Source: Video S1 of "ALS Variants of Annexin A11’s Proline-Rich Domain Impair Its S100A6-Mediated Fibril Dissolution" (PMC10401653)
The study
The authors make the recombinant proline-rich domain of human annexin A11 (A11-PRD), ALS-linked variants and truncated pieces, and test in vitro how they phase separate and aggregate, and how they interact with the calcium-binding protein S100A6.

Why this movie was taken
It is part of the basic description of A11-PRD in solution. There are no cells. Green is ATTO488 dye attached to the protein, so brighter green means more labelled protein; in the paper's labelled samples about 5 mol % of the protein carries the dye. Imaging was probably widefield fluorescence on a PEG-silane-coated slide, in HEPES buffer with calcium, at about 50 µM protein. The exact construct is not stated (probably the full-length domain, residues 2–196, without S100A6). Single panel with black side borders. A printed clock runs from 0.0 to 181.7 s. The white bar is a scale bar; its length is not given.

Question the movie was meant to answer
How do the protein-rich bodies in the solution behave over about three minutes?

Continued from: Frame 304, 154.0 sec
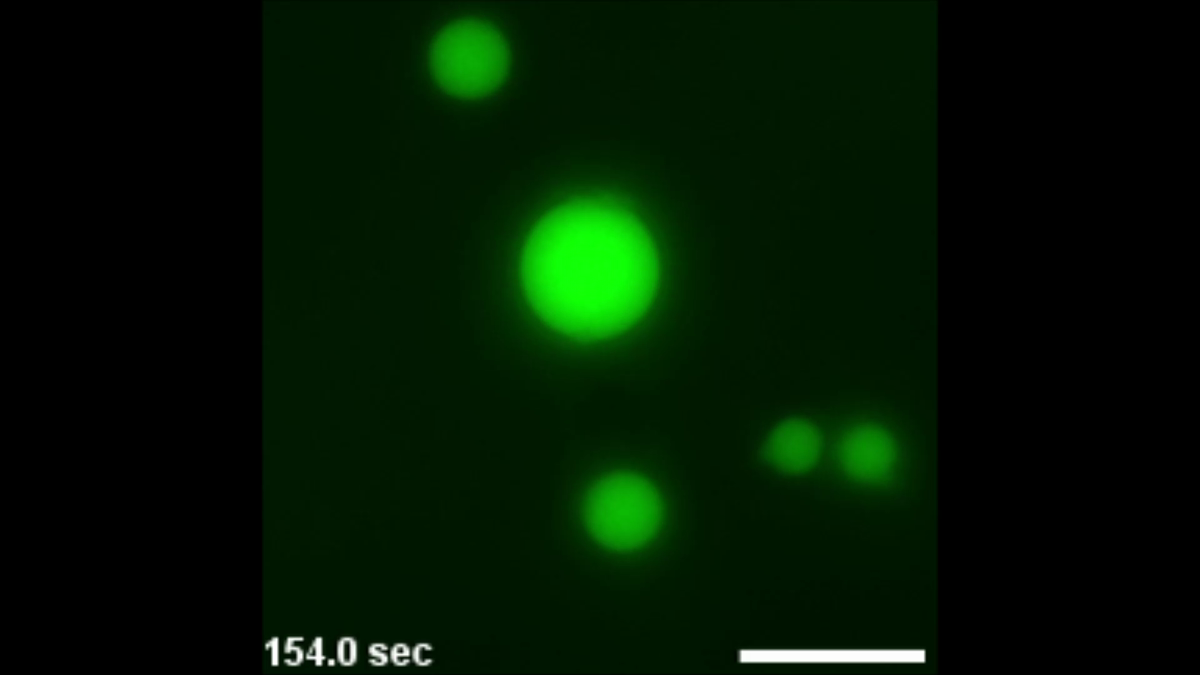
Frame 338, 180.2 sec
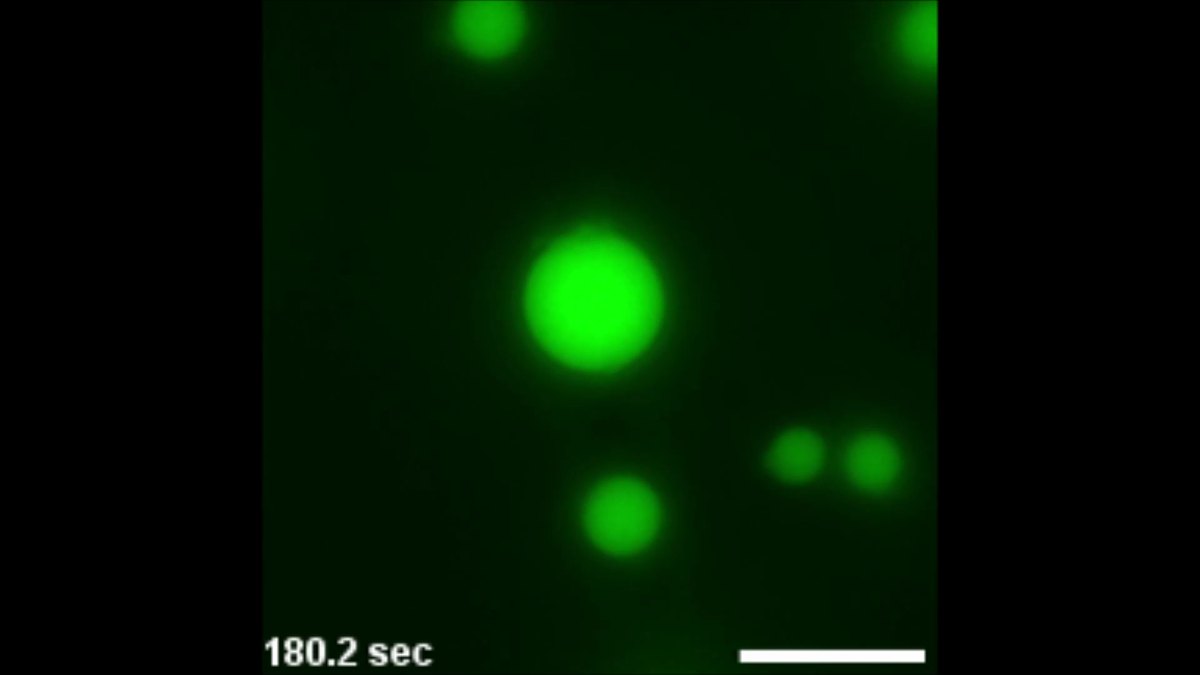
The A11-PRD droplets stay separate, now about 32 s after a tiny droplet last merged. The large product wanders up and back, then toward the lower droplet, but a wide gap remains. The droplet that was nearing it retreats and changes focus, so the earlier approach was probably chance. Diameters barely change, so exchange through the dilute phase still does not visibly coarsen the droplets.

The lower droplet's steps are more than ten times shorter than those of a similar-sized droplet early in the movie, although thermal motion should favour it over the much larger product. It is therefore probably stuck to the slide. The large product moves almost only along one line, which free thermal motion would not do; directed flow or an unseen tether may guide it. The small pair rocks by about 12 degrees and back, still unfused after roughly 75 s, with its smaller member hardly moving. If that member is anchored, the slide as well as a link may be keeping the two apart.

Faint bumps persist on the large product's upper rim. They may be bodies retained through fusion or captured since, so absorption of the earlier attachments is uncertain. Fusion shows a liquid dense phase up to about 148 s; without later mergers, hardening afterward remains untested.

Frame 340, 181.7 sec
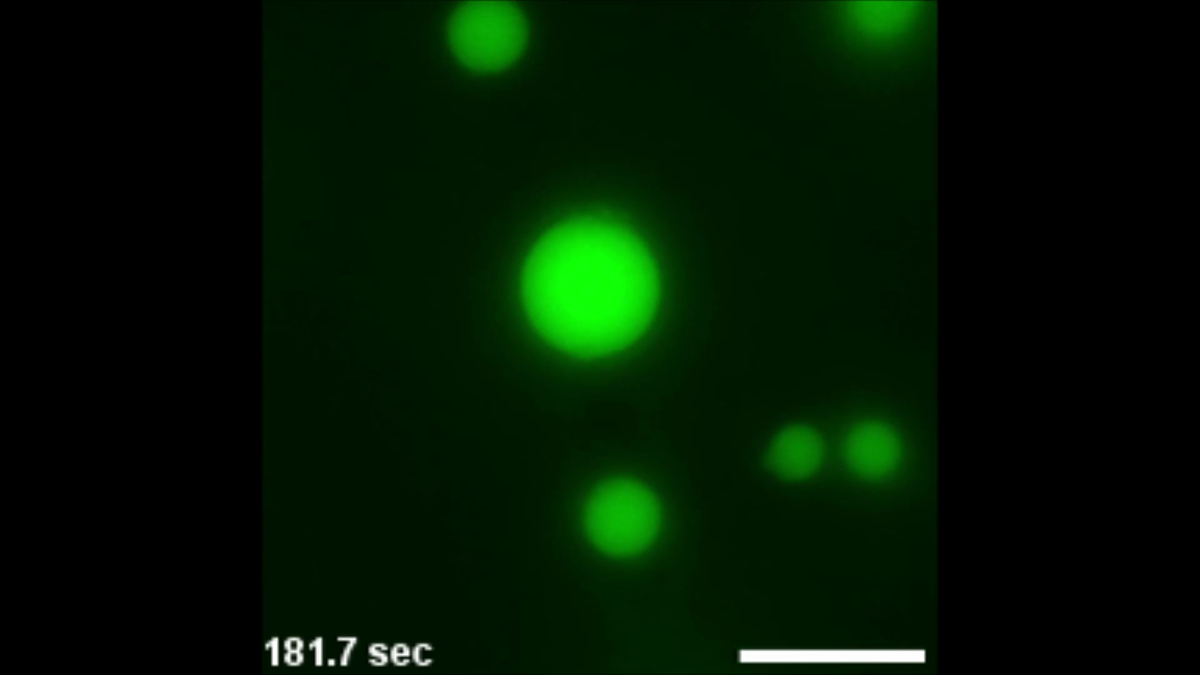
The A11-PRD droplets end the movie as separate, round bodies, about 33 s after the last tiny droplet merged and 58 s after large ones last fused. In this last 1.5 s the large product moves away from the lower droplet, while a neighbour jogs out and back and another sweeps past at the edge, blurring. The lower droplet barely shifts, which again fits sticking to the slide. The small pair rocks by about 6 degrees at unchanged spacing, still unfused after some 76 s. The large product's rim bumps blur, then one faintly returns, so whether they are attached or merely beneath it stays unclear.

Over three minutes, the protein-rich bodies behave as liquid droplets: when surfaces truly join, they flow together and round up in about a second. Reaching that contact is the slow, erratic step, probably delayed by buffer films, surface repulsion, tiny adherent bodies or anchoring to the slide. The movie shows no hardening, but late fluidity and the attached bodies' nature would need tests such as photobleaching recovery.

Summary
Purified A11-PRD chains form a dense, ATTO488-rich phase, probably through many weak contacts between disordered chains. Surface tension rounds this phase into droplets that move through a protein-poor buffer. Phase separation had already occurred at 0 s, so later "arrivals" are mostly droplets entering focus or the field. Two small droplets probably merged between 21.6 and 23.1 s. Until 70 s, droplets then met and travelled as stiff clusters without a clear merger. Fusions came in a burst: one round product replaced two droplets between 70.1 and 71.6 s, a second fusion probably followed by 72.4 s, and a smooth oval at 73.9 s was round by 74.7 s. The resulting pair stayed unfused for about 47 s. A third droplet settled beside it and all three merged between 120.9 and 122.4 s, nearly round by 124.0 s. Later, two tiny droplets were absorbed, one by the small pair's smaller member at about 140 s and one by the lower droplet at about 148 s; each host widened in a single step. Meanwhile these hosts almost stopped moving, probably stuck to the slide. Coarsening came from fusion, with no visible transfer of protein from small droplets to large ones.

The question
The bodies behave as liquid droplets: they drift, meet, fuse and relax to spheres within a second or so. The movie answers this clearly for the droplets that fused. The best evidence is the oval between 73.2 and 74.7 s, and the oval, pear and near-sphere between 121.7 and 124.0 s, whose elongation fades with a time constant of 0.6–0.8 s. The final large droplet is within about 3% of the diameter expected from the three separate droplets at 84.7 s. Contact is less predictable: neighbours can stay apart for tens of seconds. The movie answers only partly for the tiny attached bodies and for late times, since no fusion is seen after about 148 s. Other work reports that A11-PRD condensates slowly turn into amyloid (PMC10634317); nothing here shows that change.

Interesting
1. Clusters turn rigidly without merging; the small pair keeps a clear gap for about 76 s. Surface repulsion plus adhesion, unseen spacers, or contact with the slide may hold them: during the 47 s pause the central pair's steps were less than half those of an isolated droplet of similar size, and the small pair later pivots about a nearly fixed member. The linkage is fairly certain, its cause unknown. Varying salt, changing surface coating and confocal imaging in depth would help.

2. Tiny, dim bodies sit on several droplets; one lasted about a minute. Free tiny droplets of similar size were absorbed within about a second of visible contact, and one host kept its own flank body through that merger. The attached bodies are therefore more likely less fluid aggregates than ordinary tiny droplets, though a stable buffer film could also hold them. Photobleaching recovery, an amyloid dye and centrifuging the protein beforehand would test this, as would comparing ALS variants.

3. The large-droplet fusions cluster around 70–75 s and 121–122 s. One merger may shift surfaces and break the next barrier, so coarsening could proceed in cascades. With two bursts, this is tentative; chance crowding could suffice. Fusion statistics from many fields, and optical tweezers forcing one merger beside a waiting neighbour, would test it.

